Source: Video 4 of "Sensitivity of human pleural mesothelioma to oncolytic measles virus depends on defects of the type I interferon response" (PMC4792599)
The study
The authors expose human malignant pleural mesothelioma cell lines, established from patients' pleural effusions, and several healthy primary human cell types to the attenuated Schwarz vaccine strain of measles virus, and compare infection, viral replication and cell viability between them.

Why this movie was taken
It is one of a set of time-lapse films of different cell types given the virus. The cells are a mesothelioma line, probably Meso31 (Meso150 or Meso35 if the numbering differs). They were seeded in a 24-well plate the day before and infected at a multiplicity of infection of 1 with virus encoding eGFP. Green reports eGFP made from the viral genome; the grey image shows all cells. Single field, 10x objective. The printed clock appears to read days:hours:minutes, ending at 4 days 16 h 30 min; 226 frames, about 30 min apart. No scale bar.

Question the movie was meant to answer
Does the virus replicate in these cells, and what happens over time to the shape, contacts and survival of green and non-green cells?

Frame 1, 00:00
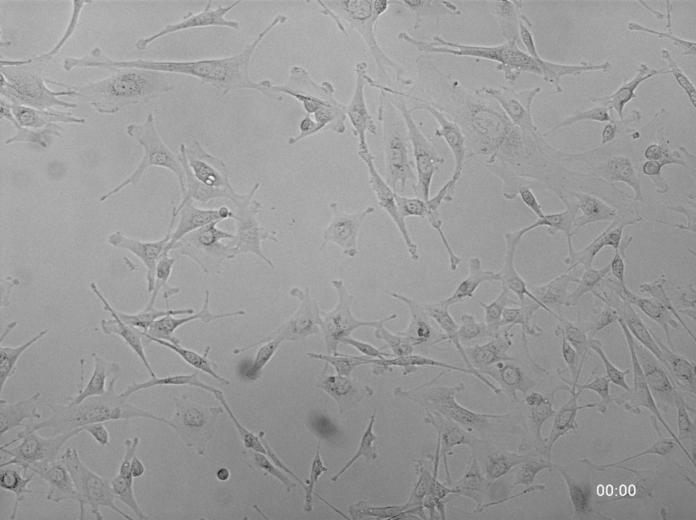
These are human mesothelioma cells, tumour cells derived from the lining of the pleura, growing attached to plastic. They pull themselves into shape with actin and adhesions, and they crawl, touch neighbours and divide. Here most are spindle-shaped or multipolar with long tapered processes, while a few are broad and thinly spread. Such a mesenchymal-like form suggests motile cells with loose contacts rather than a sealed epithelial sheet. They are crowded in one region and sparse elsewhere, so the opportunity for cell-to-cell spread differs across the field.

The experiment asks whether vaccine measles virus can use these cells. From other work, its H protein binds CD46 (or nectin-4, where present), F fuses the envelope with the membrane, and the viral polymerase copies the RNA genome in the cytoplasm. Newly made H and F on the cell surface can then fuse neighbours into syncytia. eGFP is made from the viral genome, so it reports viral gene expression rather than mere attachment.

At clock 00:00 no eGFP is detectable, and most cells are flat, with separate outlines and visible nuclei. A few rounded cells may be dividing, detaching or dying. Any virus already inside has not yet produced detectable reporter or obvious fusion.

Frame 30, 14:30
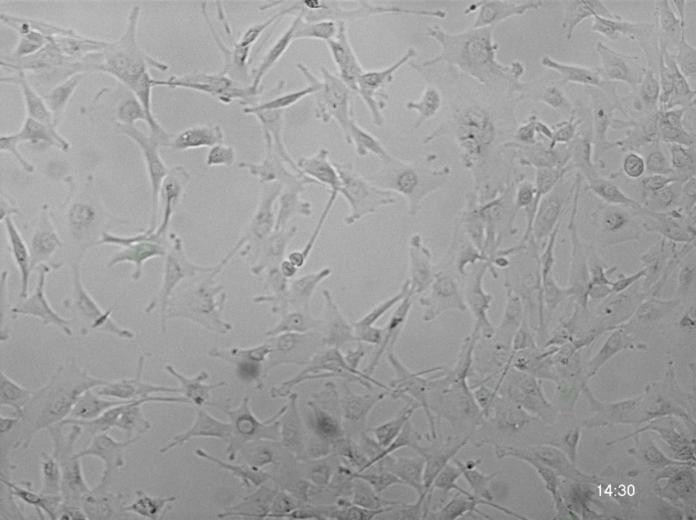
The virus has probably begun expressing its genes in at least one cell. By 14:30 a multipolar cell in the sparse region carries a faint eGFP signal, with fainter traces possible in the crowded region. The lag fits what is known of measles virus: after entry, its polymerase must transcribe the genome, then eGFP must be translated, fold and accumulate. Dark cells may therefore be uninfected or still below detection. The time from adding virus to the start of filming isn't given.

Meanwhile the population behaves like a healthy, motile tumour culture. Cells crawl, extending and retracting long processes and swapping neighbours within hours. Rounded cells and tight round pairs appear repeatedly from 02:30 onward, then rounded cells give way to flat ones, so many are probably in mitosis. Division, perhaps with some immigration, makes the field more crowded, giving the virus more contacts to spread through. The eGFP-positive cell remains flat and attached, and no clear syncytium has formed.

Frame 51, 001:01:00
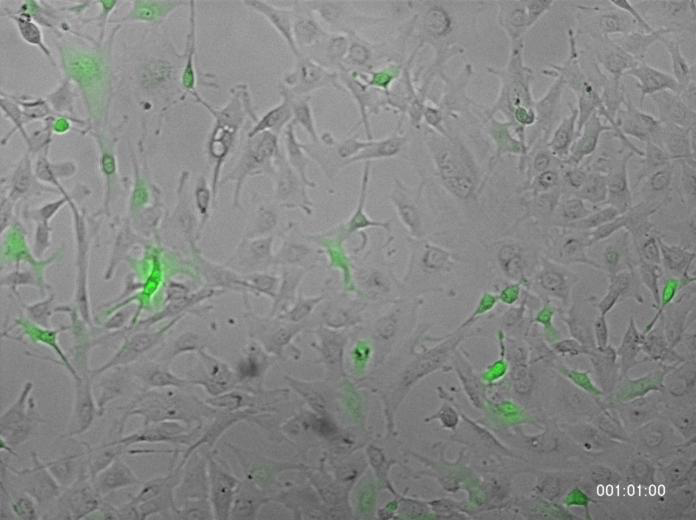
Viral gene expression is now under way in many cells. From one clear eGFP-positive cell at 14:30, the count rises to a few by 18:00 and roughly two dozen by 1 day 1 h, while individual cells brighten as viral RNA and reporter accumulate. Positive cells light up far apart, in sparse and crowded regions alike, so most are probably separate infections by the original inoculum reaching detection at different times; early spread between cells is possible too. Most cells remain dark, despite a nominal multiplicity of 1, suggesting slow or inefficient infection of many cells.

Near the first positive cell, a neighbour becomes faintly positive by 18:00. The two touch by 21:30, then form one bright cluster. This could be early H/F-driven fusion, but overlapping cells would look similar.

Most infected cells stay attached with processes, though one small cell in the sparse region has rounded. Rounded pairs of dark cells suggest division continues.

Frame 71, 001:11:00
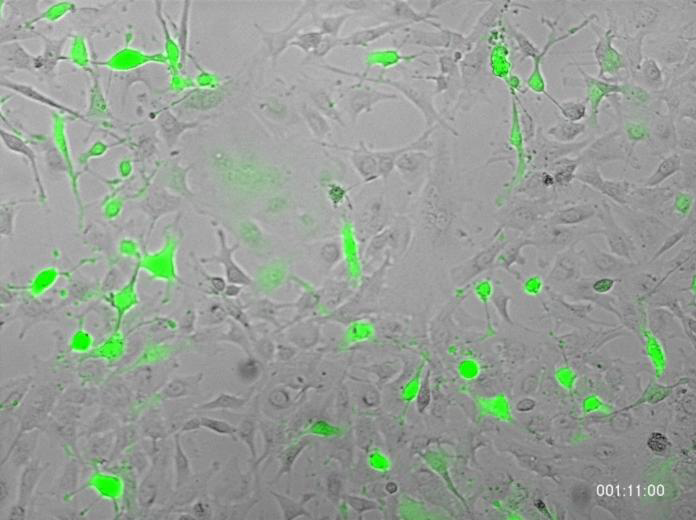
Infected cells are now making much more viral product, and many are losing their spread shape. The eGFP-positive count rises from about two dozen to roughly forty, and the early positives become far brighter. Over the same hours several shrink from flat, multipolar forms into compact or round bodies trailing thin, beaded processes, as if adhesions fail and the edge retracts. Near the top of the crowded region, one positive cell breaks into a granular, blebbing mass by 09:30, probably dying.

Rounding is not always death. One positive cell rounds at 02:30 and is replaced by two small, separate positive cells by 04:30, so an infected cell probably divided.

The cluster I suggested might be fusing resolves into two distinct cells by 03:00, and they stay distinct to 06:00, favouring overlap. A broad, faint patch with several brighter ovals, possibly nuclei, could be an early syncytium or thin overlapping cells. Most dark cells remain flat and attached.

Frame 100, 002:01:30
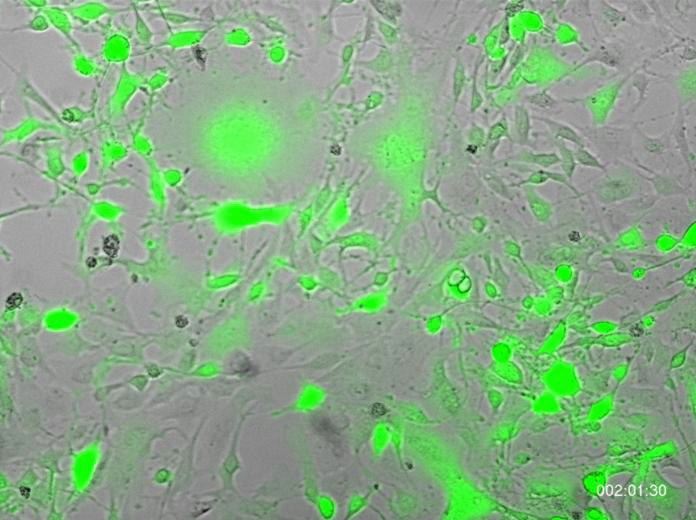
The virus now appears to be spreading between cells, partly by fusing them. eGFP-positive cells more than double over these 14.5 hours, to roughly a hundred. Many new, dim positives appear beside bright ones in the crowded region, as expected for local spread, though late expression from the inoculum could contribute.

The broad, faint patch brightens steadily and draws into a rounded, granular mass many cells wide, which now favours a syncytium over overlapping thin cells. Beside it, a broad, previously dark area studded with nucleus-like granules becomes positive by about 18:00. It may have joined by fusion or already been a giant cell. Below the first mass, a bright cell touches a dimmer neighbour by 23:00, and by 2 days 1 h 30 min they form one evenly bright body, suggesting mixed cytoplasm.

Death also follows infection: a positive cell blebs from about 18:00, and by the end only dark, granular remains lie there, probably because its membrane ruptured and eGFP leaked out. Dark debris therefore need not be uninfected.

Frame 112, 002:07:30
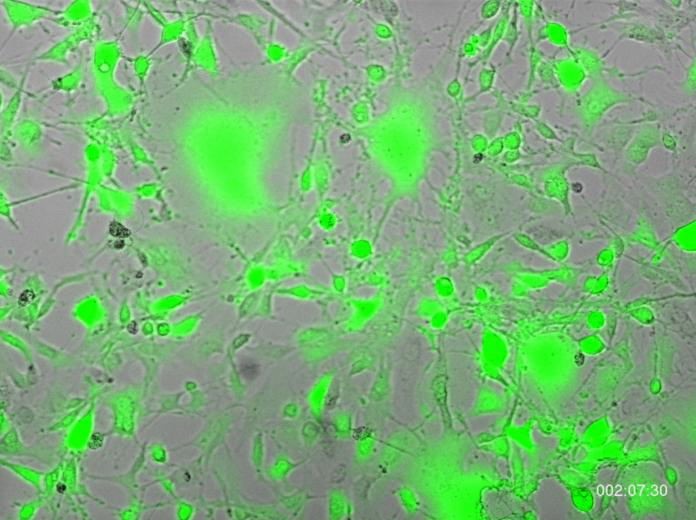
The infection is now advancing largely by fusion, with syncytia absorbing infected neighbours. The two-cell body below the first large mass bends toward it, meets it by 2 days 3 h 30 min as a brighter lobe, and loses its boundary by 04:30. Brightness evens out within about two hours of contact, as expected if eGFP diffuses through shared cytoplasm; simple overlap would not readily do this. In the crowded region, a large polygonal cell merges with the cell above it between 02:30 and 04:30, and a round cell beside it merges with an oval one by 05:30. H and F on infected surfaces probably drive these fusions.

The syncytia then change shape. The second mass shortens, brightens and leaves thin strands, suggesting contraction as adhesions release. The new one in the crowded region becomes broad and blurred by 07:30, probably bulging above the focal plane, although thin spreading is possible.

Many previously dark single cells become dimly positive, so spread or delayed expression continues alongside fusion.

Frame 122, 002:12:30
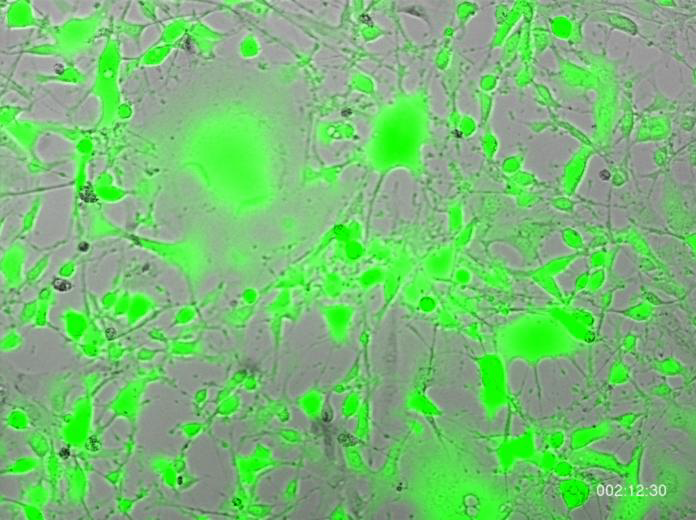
Syncytia are now pulling themselves in, probably because actomyosin tension outlasts their grip on the plastic. The syncytium in the crowded region first widens and dims, with granules visible, which favours the thin spreading I ranked second over bulging. From about 11:00 its free edge turns scalloped, and by 12:30 it is a compact, brighter body trailing retraction fibres from its last adhesions. Dimming while broad and brightening while compact fits a similar amount of eGFP in a changing thickness, so brightness here need not track viral synthesis. The second mass contracts likewise from about 10:00.

Fusion probably continues. Beside the crowded-region syncytium, a bright cell meets a dimmer one by 10:00, keeps it as a dim lobe until 11:30, then becomes evenly bright by 12:30.

The mass at the bottom edge fades by 12:30 and shows vacuole-like bodies. It may be diluting eGFP by spreading or fusing, or leaking as it degenerates. Few clearly eGFP-negative cells remain, and bare gaps widen as cells shrink.

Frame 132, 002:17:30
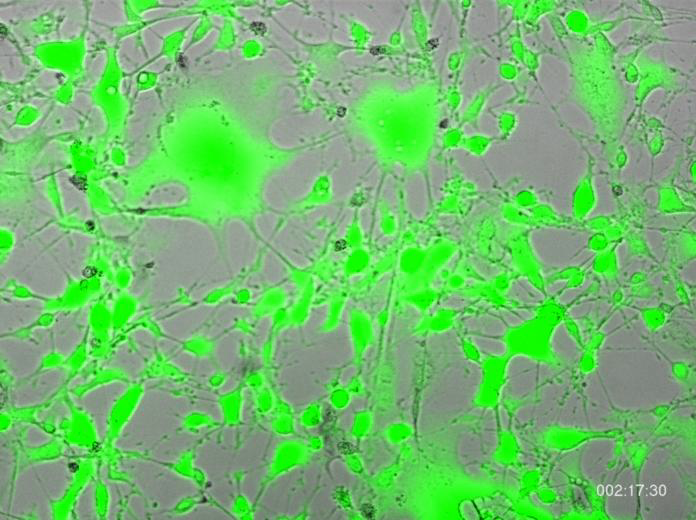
The infected layer is giving up its hold on the plastic, and the largest syncytium now retracts as the smaller ones did. Its thin, faint skirt, which reached the crowded region at 12:30, draws in over the next five hours. By 17:30 its margin is scalloped between remaining anchor points, retraction fibres trail behind, and its centre is brighter. Actomyosin tension on failing adhesions would produce this pattern.

The contraction isn't uniform. The crowded-region syncytium tightens mostly by 14:00, when the boundary with a bright cell at its upper edge has also disappeared, probably by fusion. It then abuts the bright body below it, so far without clear evidence of fusion. The second mass instead becomes broader, paler and blurred, so it may be bulging off the plastic or spreading again.

The bottom-edge mass brightens again from about 15:00, which weakens my suggestion of leakage: cytoplasm redistributing within an intact syncytium fits better, though new eGFP could contribute.

Smaller infected cells gather into strand-linked clusters as gaps widen. Two bright cells come side by side yet keep separate outlines, so contact alone has not visibly merged them.

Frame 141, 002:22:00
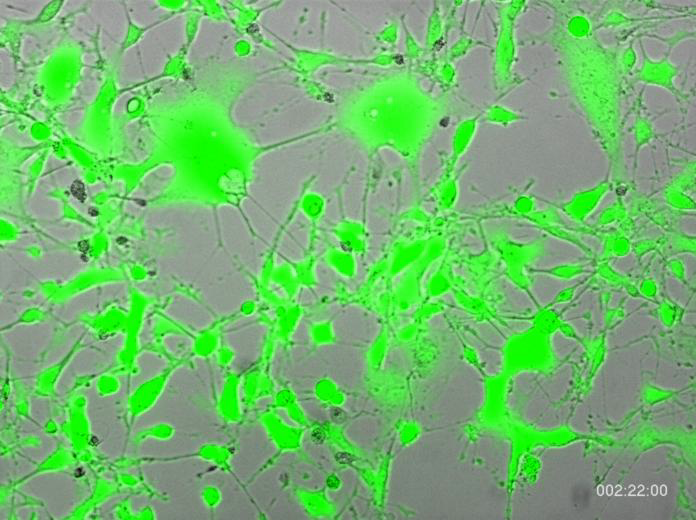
At least one syncytium has now probably lost its grip altogether. The bottom-edge mass is still broad at 2 days 20 h, with sharply outlined, vacuole-like bodies. It narrows by 20:30 and is gone by 21:00, leaving mostly bare plastic. Loss this abrupt suggests its last anchors failed, so that it recoiled out of the field or floated off. Rupture is possible, but gradual leakage would not readily explain it.

Fusion probably continues. The crowded-region syncytium and the body below it, merely abutting at 17:30, share a broad, bright neck by 21:00. The lower body also sends a bridge toward a branched cell beneath it by about 20:00, and by 22:00 the near part of that cell is almost as bright, though its far arm stays dimmer. The branched cell contracts in the same half hour, which could add to its brightening.

The largest syncytium contracts further, and its strand to the neighbouring mass looks thicker and straighter, as if under tension. Clear, rounded bodies appear at its lower margin from about 19:00, perhaps blebs or vacuoles, an early sign of damage.

Smaller infected cells still move: one elongates by 19:00, then shortens by 22:00, so strong eGFP does not mean the cytoskeleton has stopped working.

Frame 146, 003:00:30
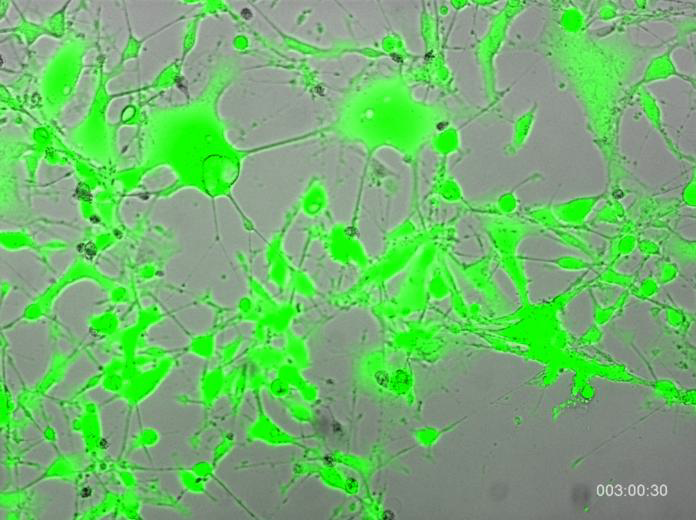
The crowded-region syncytium suddenly loses its lower anchors, and stored tension pulls it into its remaining attachments. It keeps its long lower arms until 3 days 0 h, then within one 30-minute step they collapse upward into a ragged, compact mass beside bare plastic. A cell above it is now drawn out in a straight, taut process toward it, suggesting that force passes through these cell connections. The mass stays bright, so most eGFP has not leaked out, though beaded fragments at its lower edge could be blebs or torn cytoplasm. This visible recoil makes anchor failure more plausible for the bottom-edge mass that vanished earlier.

In the largest syncytium, the clear bodies at its lower margin give way by about 23:30 to one large round compartment, which remains as the syncytium shrinks. Coalescing vacuoles or a swelling bleb could explain this; either suggests failing membrane or volume control. A thin, granular mass in the lower centre also contracts, revealing dark, rounded bodies, probably degenerating cells.

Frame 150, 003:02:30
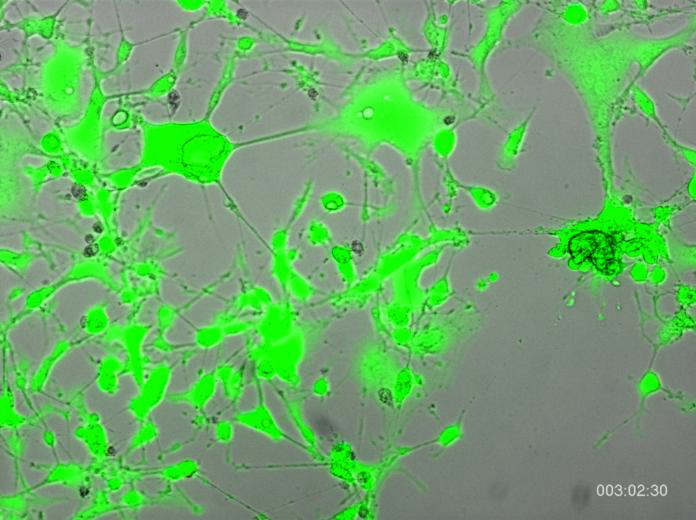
The crowded-region syncytium has gone from recoil to structural breakdown, probably dying as it contracts. Its surface turns granular by 3 days 1 h. Over the next hour its lower-right arm and left-hand attachments give way, and the body is hauled up toward its remaining connection with the pale syncytium above. By 02:00 it is a compact ball with a dark, vesicle-like core and rounded blebs, leaving eGFP-positive fragments on bare plastic. Actomyosin force on a weakening cortex and failing adhesions would explain this. The ball's bulk still holds eGFP, so complete lysis is not evident.

The collapse clears a wide area because small infected neighbours are dragged along or bunched against the mass; some may have fused with it, but several keep round outlines.

Elsewhere, the large compartment in the largest syncytium persists as the body tightens, becoming broader and irregular. Beside the pale syncytium, a once-bright separate cell now appears as an equally dim arm, suggesting that fusion continues even as other syncytia fail.

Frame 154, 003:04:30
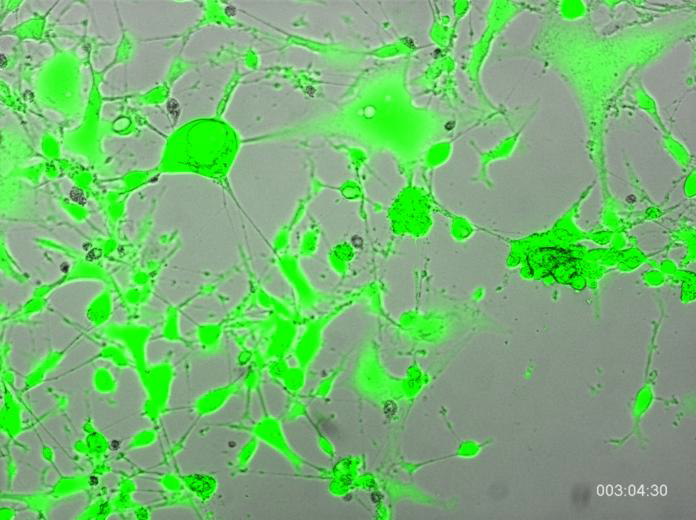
Contraction now takes a group of infected cells in the central region through the same collapse as the crowded-region syncytium. Its branched bodies draw together from 3 days 3 h, and by 04:00 they form one compact, granular ball held below by taut fibres. Within the next 30 minutes it is pulled up toward its remaining links, leaving fibres behind, so its lower anchors probably failed. It stays bright, so wholesale lysis is unlikely, but whether its cells fused or merely bunched is unclear.

The crowded-region syncytium, a ball at 02:30, is drawn out sideways toward this group while a strand joins them, suggesting that tension in one dying mass deforms another.

The largest syncytium rounds into a dome, and its compartment now fills much of it, consistent with a swelling vacuole or bleb.

Nearby, an apparently single bright body resolves into several separate cells, a reminder that crowding can mimic fusion.

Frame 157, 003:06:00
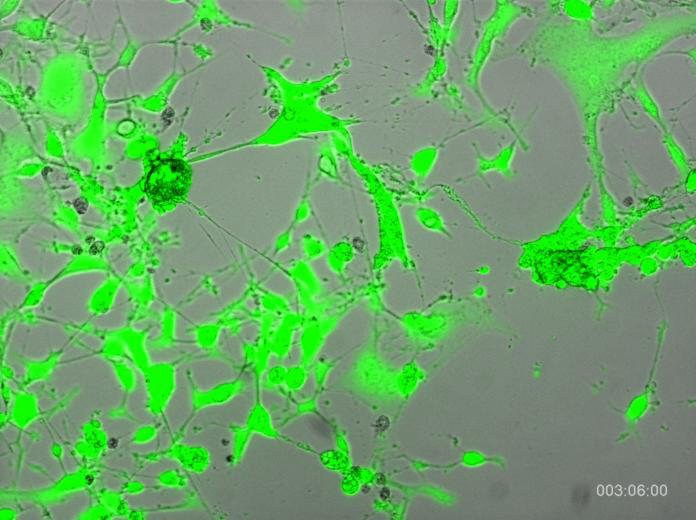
The largest syncytium now fails abruptly and probably dies. Still a dome at 3 days 5 h, by 05:30 it is a dark-rimmed ball pushing out large, smooth, eGFP-filled blebs, as if contraction squeezes cytoplasm through a weakened cortex. By 06:00 most of these blebs are gone and the ball, now smaller, dark and granular, has been jerked most of its own width away from the tethered mass, so other links probably pulled it. It keeps eGFP, so lysis is at most partial.

The neighbouring mass tethered to it begins drawing in by 05:00. Over the next 30 minutes it loses its broad skirt, shifts toward the largest syncytium and leaves radiating fibres on the plastic, so it had been widely attached, which favours spreading over bulging. By 06:00 it is stretched between its remaining links.

The central group, a ball at 04:30, is pulled into a long column joined to this mass. Its strand to the crowded-region syncytium, straight at 05:30, is slack by 06:00, so that link has lost tension, though no break is visible. Failure of one syncytium's anchors thus appears to redistribute load across its neighbours.

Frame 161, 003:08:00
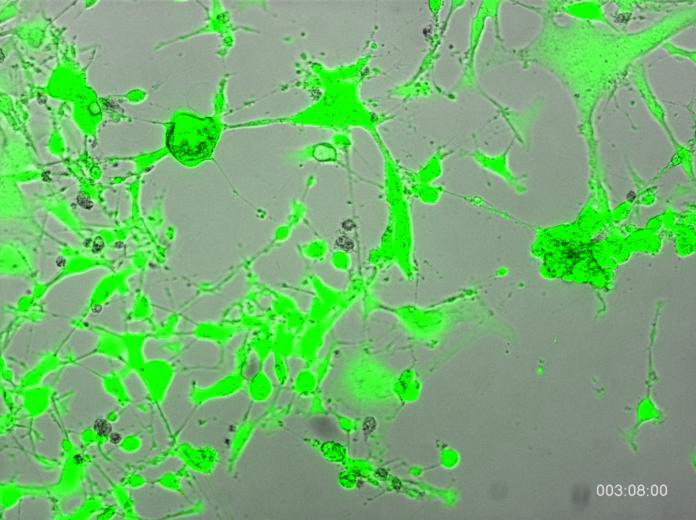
The largest syncytium, already collapsed, is now hauled about by its remaining links as its last anchors fail. By 3 days 6 h 30 min it has moved up by nearly half its width, and its lower fringe has cleared the plastic. The straight strand from its underside parts by 07:00, leaving a beaded end. Freed from that restraint, it shifts by about another half width toward the tethered mass between 07:00 and 08:00, suspended between three or so links. Its granular surface gives way to a smooth, eGFP-filled dome with dark granules pushed to the rim, perhaps a swelling bleb or vacuole-free cytoplasm. Retained eGFP still argues against full lysis.

A second collapse follows at the upper left: a pale, blurred, probably bulging body persists to 06:30, and in its place by 07:00 is a smaller, brighter mass that tightens further.

The crowded-region syncytium grows more lobed, suggesting continued blebbing. Its slack strand is straight again by 08:00, now ending at two bright cells that have come together, so the link has regained tension. Near the bottom, an infected spindle cell rounds up.

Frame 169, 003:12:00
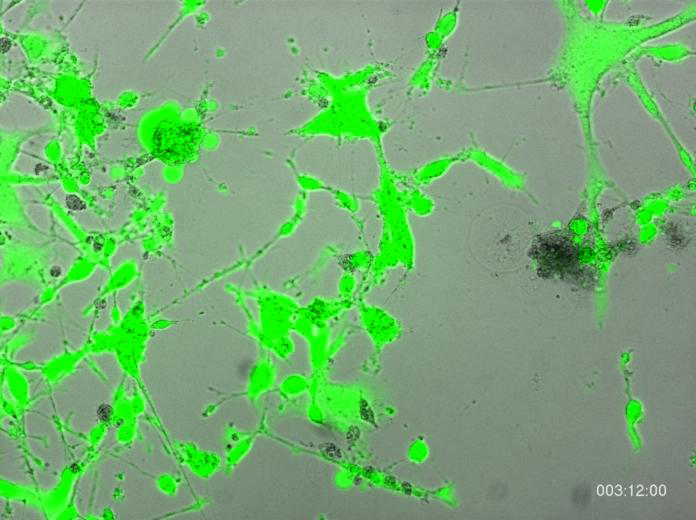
The crowded-region syncytium now lyses, ending its long contraction in membrane rupture. At 3 days 8 h 30 min it pushes out smooth, eGFP-filled blebs. By 09:30 these have ballooned and dimmed, while the body has lost nearly all eGFP and is a dark, granular mass. The blebs become almost eGFP-free outlines by 10:00, so their membranes probably became leaky later than the body's, perhaps because they were partly sealed off. Parts of the attached chain darken too, but several round cells and the pale syncytium's arm keep eGFP. They were therefore probably bunched or adherent rather than still sharing cytoplasm with it.

The largest syncytium holds its dome until 11:30, then by 12:00 is a granular core with large blebs, its strand to the tethered mass parted. That resembles the stage just before the lysis above, but it still retains eGFP.

In the centre, a thinly spread infected cell or syncytium snaps from its skirt into a compact, granular body by 09:30, and nearby cells draw into clusters.

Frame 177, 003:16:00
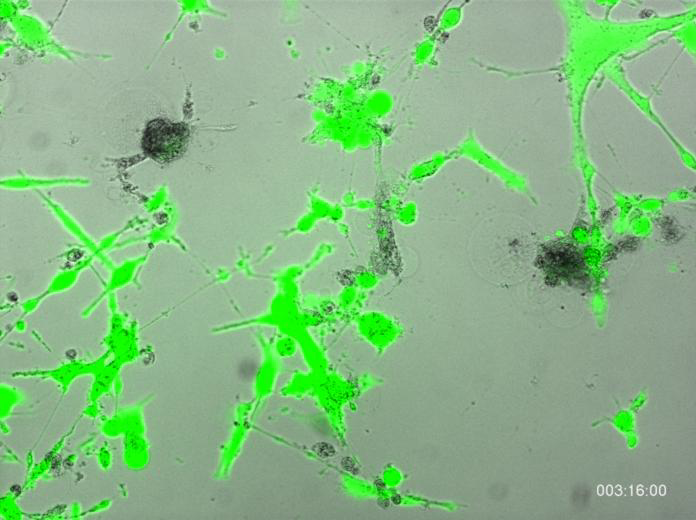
Lysis is now taking the syncytia one after another. The largest syncytium, granular and blebbing at 3 days 12 h, loses nearly all its eGFP by 12:30, leaving a dark core and empty bleb outlines, so its membrane probably ruptured.

The column in the central group follows between 14:30 and 15:30, darkening along almost its whole length while round cells beside it stay bright. That favours a truly fused column with merely adherent neighbours, which I had left open. The tethered mass keeps its eGFP, so the strand joining them probably wasn't an open cytoplasmic channel. It nevertheless balls up and blebs by 15:30, perhaps released from the column's tension or starting the same death.

Detachment also continues: the collapsed upper-left mass leaves its site by 15:30 and the pale sheet at the left edge by 16:00, both still eGFP-positive when last seen. In the lower centre, the thin body compacts and separate cells become a smooth, branched body, suggesting that fusion persists. The pale syncytium remains spread.

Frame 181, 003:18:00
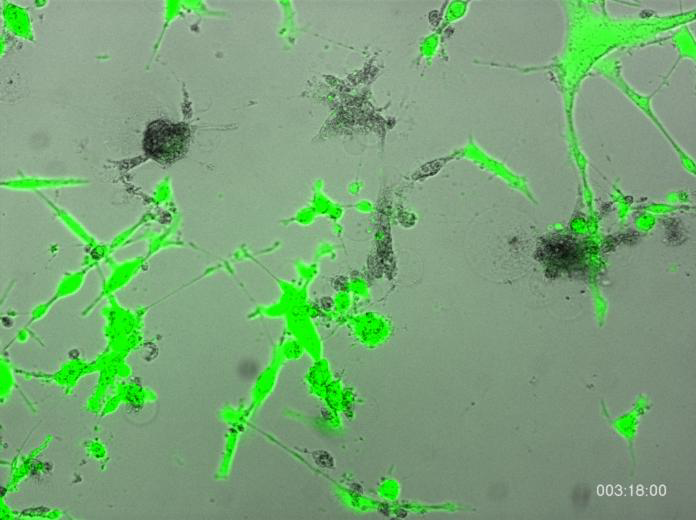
The tethered mass now lyses, so its blebbing at 3 days 15 h 30 min was the start of the same death, whether or not lost tension helped trigger it. Its body dims by 16:30 and is almost dark by 17:00, while its blebs still hold eGFP; by 17:30 they too are faint outlines. This repeats the order seen in the crowded-region syncytium, supporting the idea that some blebs are partly sealed off.

Smaller cells follow. A spindle cell beside the column fades between 16:30 and 17:30, yet the cell linked to it stays bright, so they probably don't share open cytoplasm. A round cell next to the column keeps its eGFP until 17:30, then is dark and granular by 18:00. Visible giant-cell size is therefore not required for lysis.

At the lower left, a bleb swells and empties by 17:30 while the granular body beside it retains eGFP, so leakage order varies. The branched lower-central body retracts, its lower part becoming lobed and granular, while the pale syncytium remains spread.

